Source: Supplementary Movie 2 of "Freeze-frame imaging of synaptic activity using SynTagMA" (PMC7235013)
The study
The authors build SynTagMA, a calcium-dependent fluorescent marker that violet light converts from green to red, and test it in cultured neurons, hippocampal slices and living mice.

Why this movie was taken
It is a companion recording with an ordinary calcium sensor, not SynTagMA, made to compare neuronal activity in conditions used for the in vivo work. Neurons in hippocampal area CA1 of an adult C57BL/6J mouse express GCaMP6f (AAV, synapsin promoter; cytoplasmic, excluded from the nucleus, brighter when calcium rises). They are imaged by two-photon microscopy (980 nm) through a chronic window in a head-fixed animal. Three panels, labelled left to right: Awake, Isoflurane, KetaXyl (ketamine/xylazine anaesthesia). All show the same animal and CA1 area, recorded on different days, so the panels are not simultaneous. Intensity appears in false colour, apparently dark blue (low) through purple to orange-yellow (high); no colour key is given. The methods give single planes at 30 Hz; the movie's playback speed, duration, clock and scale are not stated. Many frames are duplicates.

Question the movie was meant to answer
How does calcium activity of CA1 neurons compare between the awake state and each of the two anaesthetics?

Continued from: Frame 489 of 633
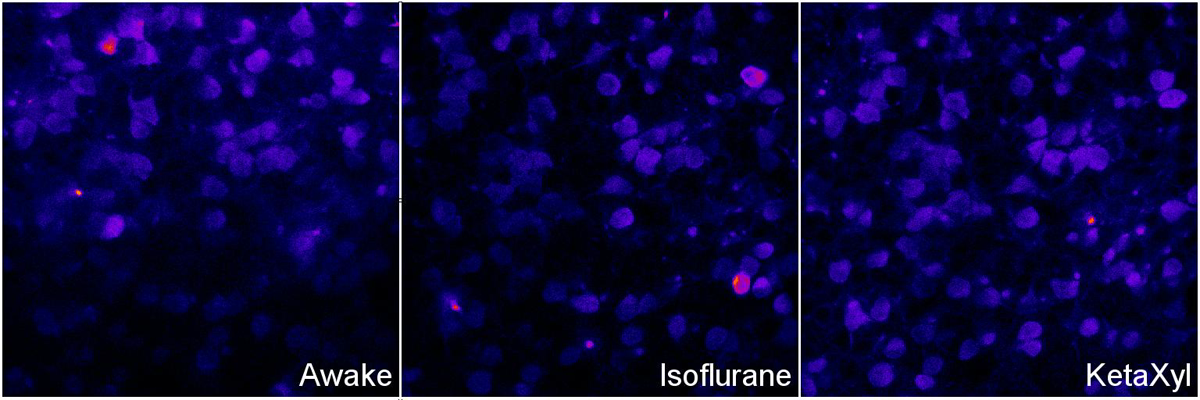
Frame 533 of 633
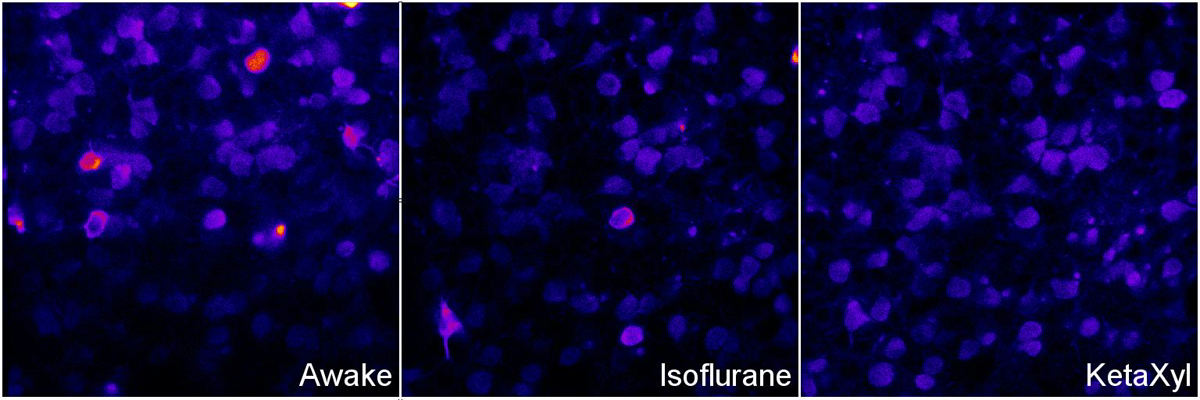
Awake CA1 neurons climb from near quiet into another strong, staggered episode, while isoflurane-treated cells stay mostly quiet before a few fire in succession. In the awake animal, a soma near the upper edge surges abruptly and stays saturated, probably through prolonged spiking, while a cell below the central cluster brightens more modestly. Two neighbouring somata, a cell with fine processes near the right edge and a small bright spot beside a dimmer soma then flare close together, suggesting shared drive. The right-edge cell dims quickly, consistent with a short burst, whereas the first soma is only now decaying. A ringed neuron and a left-edge structure join late.

Under isoflurane, the previous pair fades and one upper soma flares briefly before the lull. A ringed lower soma then fires; as it dims, a central soma and apparently the cell with the descending process light up. This sequence looks less synchronous than earlier joint episodes.

Under ketamine/xylazine, the small spot vanishes quickly, consistent with a brief neurite transient; somata remain steady.

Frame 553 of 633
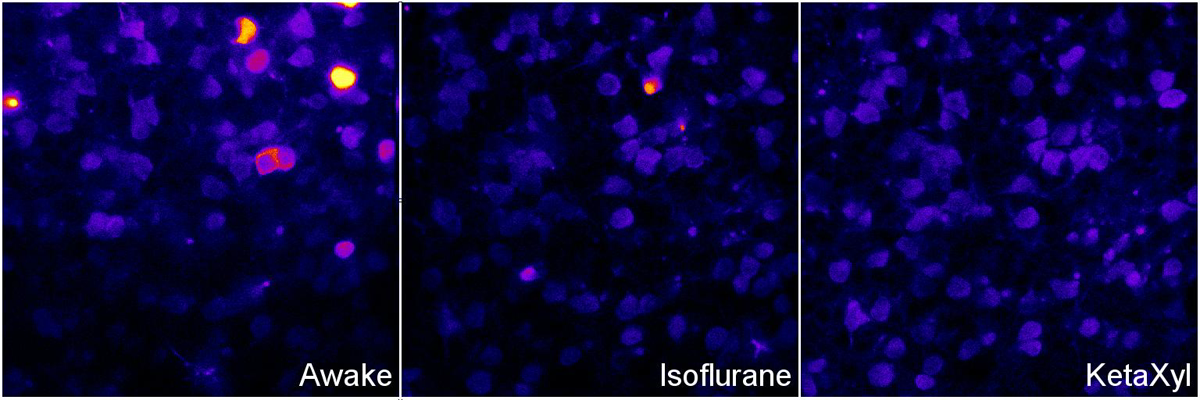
Awake CA1 neurons keep their strong episode going by handing it to new cells, while under isoflurane firing narrows mainly to one soma. In the awake animal, the mid-left neighbours brighten further and then clear their calcium. A crescent-shaped soma at the upper edge builds up as the cell touching it decays, and an upper-right soma then surges to saturation, probably through a long burst. In the central cluster, one soma flares first; its neighbour lights up late as a sharp ring around a dark nucleus, so both fired. A lower-right soma brightens, dims and brightens again beyond its first peak, so it probably spiked again, although resting cells dim slightly at the same moment and a brief focus shift may deepen the dip.

Under isoflurane, the central ringed soma and the cell with the descending process fade. An upper soma flares abruptly and stays bright with a second rise, suggesting repeated spiking largely without partners. A branched process and a lower soma respond only weakly.

Under ketamine/xylazine, the recurrent small spot flares and a short process above a group of cells lights up almost with it. Somata remain steady, so calcium entry is again confined to small, probably neuritic structures.

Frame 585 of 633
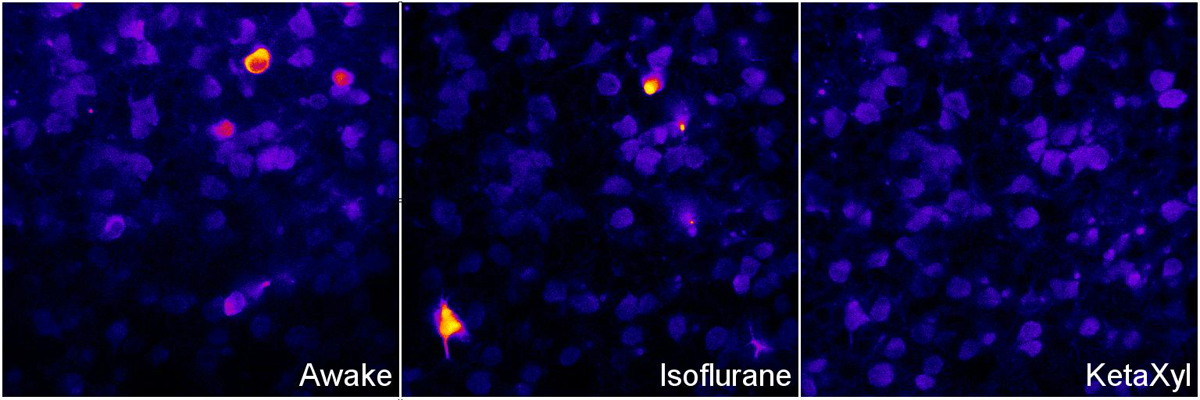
Under isoflurane, two CA1 neurons hold high calcium for most of this stretch, firing again and again, while most neighbours stay quiet. A large soma with several processes, apparently the cell with the descending process, climbs rapidly to saturation; the upper soma also stays bright. Their signal is not a plateau: the upper soma rises abruptly and decays several times, as if each new burst tops up calcium before extrusion has finished. Both cells and a small neurite-like spot dim and then rise again almost together near the end. Resting cells hold their brightness through the dip, and three adjoining neurons of the central cluster flare during it, so renewed, possibly shared, spiking explains it better than a focus shift.

Awake neurons keep passing activity on. As the ringed central neuron peaks and then clears its calcium, a soma beside the cluster and one toward the right edge flare together and fade, the latter faster. Weaker lower cells follow. The upper soma that had touched the active crescent-shaped cell then bursts again from near baseline, its nucleus dark within a bright ring.

Under ketamine/xylazine, the recurrent small spot flares once more, but somata remain steady, including the likely counterpart of the large isoflurane cell, supporting state-dependent suppression.

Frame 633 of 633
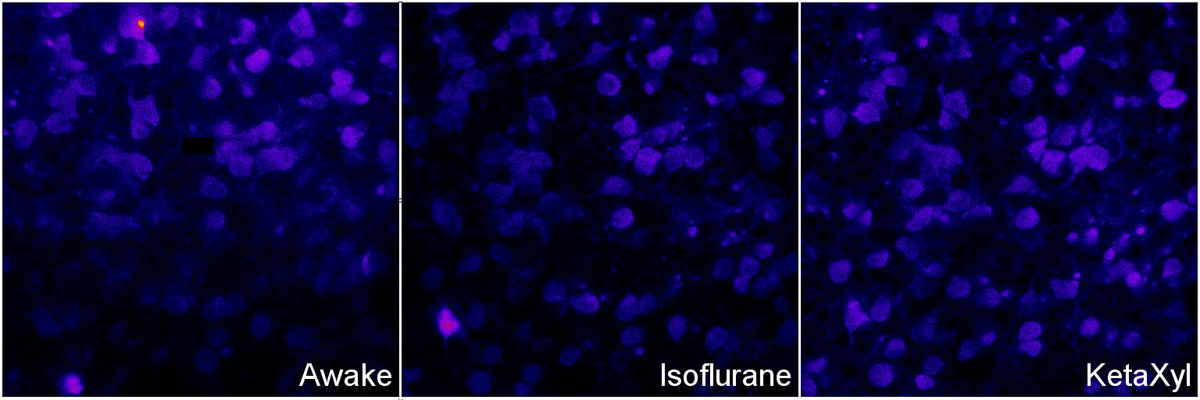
CA1 neurons awake and under isoflurane end the movie by clearing most of their calcium, but only after one more joint response each. Under isoflurane, the upper soma dims, is topped up once more and then decays to baseline. The large cell falls further while the upper soma is still bright, then climbs again within a few frames of a ringed central soma, two lower somata and a small spot, before partly fading. Separate courses followed by close onsets suggest renewed spiking with some shared drive.

In the awake animal, the upper soma decays slowly. A ringed mid-left neuron and several lower cells flare within a few frames of each other, another mid-left soma follows, and almost the whole field then falls silent. The lower-edge cell later fires again, and a small neurite-like spot lights up last.

Under ketamine/xylazine, the spindle-shaped soma at the edge of the central cluster brightens briefly and weakly; other somata remain steady to the end. In this one animal, frequent calcium transients therefore persist under isoflurane but are rare, small and brief under ketamine/xylazine. Over the whole movie, awake cells coincide more than independent timing predicts, whereas overlap under isoflurane is close to chance. Firing with little calcium entry could be missed, and recording on different days limits the comparison.

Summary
When CA1 neurons fire, calcium enters through voltage-gated channels and brightens GCaMP6f; extrusion and sensor unbinding then dim it. Times are frame numbers, because the movie has no clock.

In the awake animal, scattered neurons burst partly in turn and partly in staggered groups. A cell bright at frame 1 soon returned to baseline; joint episodes built up around frames 85–91, 379–391, 523–553 and 585–595, and the field fell almost silent near frame 625.

Under isoflurane, single-cell transients gave way to joint firing by frame 143. Groups with changing members then alternated with lulls, for example around frames 211–219, 275–287 and 417–453. Late on, around frames 537–633, two neurons held high calcium through repeated bursts with few partners.

Under ketamine/xylazine, most somata stayed steady, but not all. One spindle-shaped soma flared at frame 127 and more weakly at frames 397 and 587, another element of soma size responded faintly at frame 385, and small neurite-like spots flickered throughout. Thin processes often cleared calcium before somata, as expected from their larger membrane area per volume.

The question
The movie answers this partly. Awake and isoflurane-treated CA1 neurons produce similar numbers of strong calcium transients, about 240 each at one detection threshold, against 8 under ketamine/xylazine. Frame 219 shows the contrast well, with bright somata in the first two states and none in the third. Ketamine/xylazine therefore makes calcium transients rare, small and brief rather than abolishing them.

Joint firing is clearer in the awake animal. The number of cells active together varies 1.3–1.4 times more than when each cell's timing is shuffled, but under isoflurane no more than chance, with at most weak clustering of onsets. Leaving out frames with a brightness or focus change keeps an awake excess (1.2 times). In seven mice, anaesthesia likewise reduced correlations between CA1 cells, isoflurane least (PMC8016109).

The evidence is one animal recorded on different days, with unknown anaesthetic depth and order and no playback speed. Silence in calcium is not silence in spiking: under ketamine/xylazine, calcium transients fell more than firing rates did in that study, so spikes may continue unseen here.

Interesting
1. Under ketamine/xylazine, one small spot flares about twelve times at the same place, most strongly at frames 141 and 333, while nearby somata stay dark. A faint halo at frame 333 suggests a process whose cell lies outside the plane; local dendritic calcium entry is the alternative. Recurrence is sure; its identity is not. Volumetric imaging with sparse labelling could trace it.

2. The spindle-shaped soma active under ketamine/xylazine is probably the neuron that bursts under isoflurane at frames 325, 393 and 407. Its transients there are larger and slower to decay. Ketamine may limit calcium entry per burst by blocking NMDA receptors, or the cell may simply fire fewer spikes. Confidence is good for the match and low for the cause. Simultaneous calcium imaging and cell-attached recording would separate these.

3. Under ketamine/xylazine, somata low in the field appear about two and a half times brighter at rest than their likely isoflurane counterparts, but those in the upper third do not. This regional pattern points to a tilted or shifted focal plane rather than raised resting calcium; confidence is moderate. Calcium lifetime imaging of matched cells in full volumes, with drug order varied, would help.

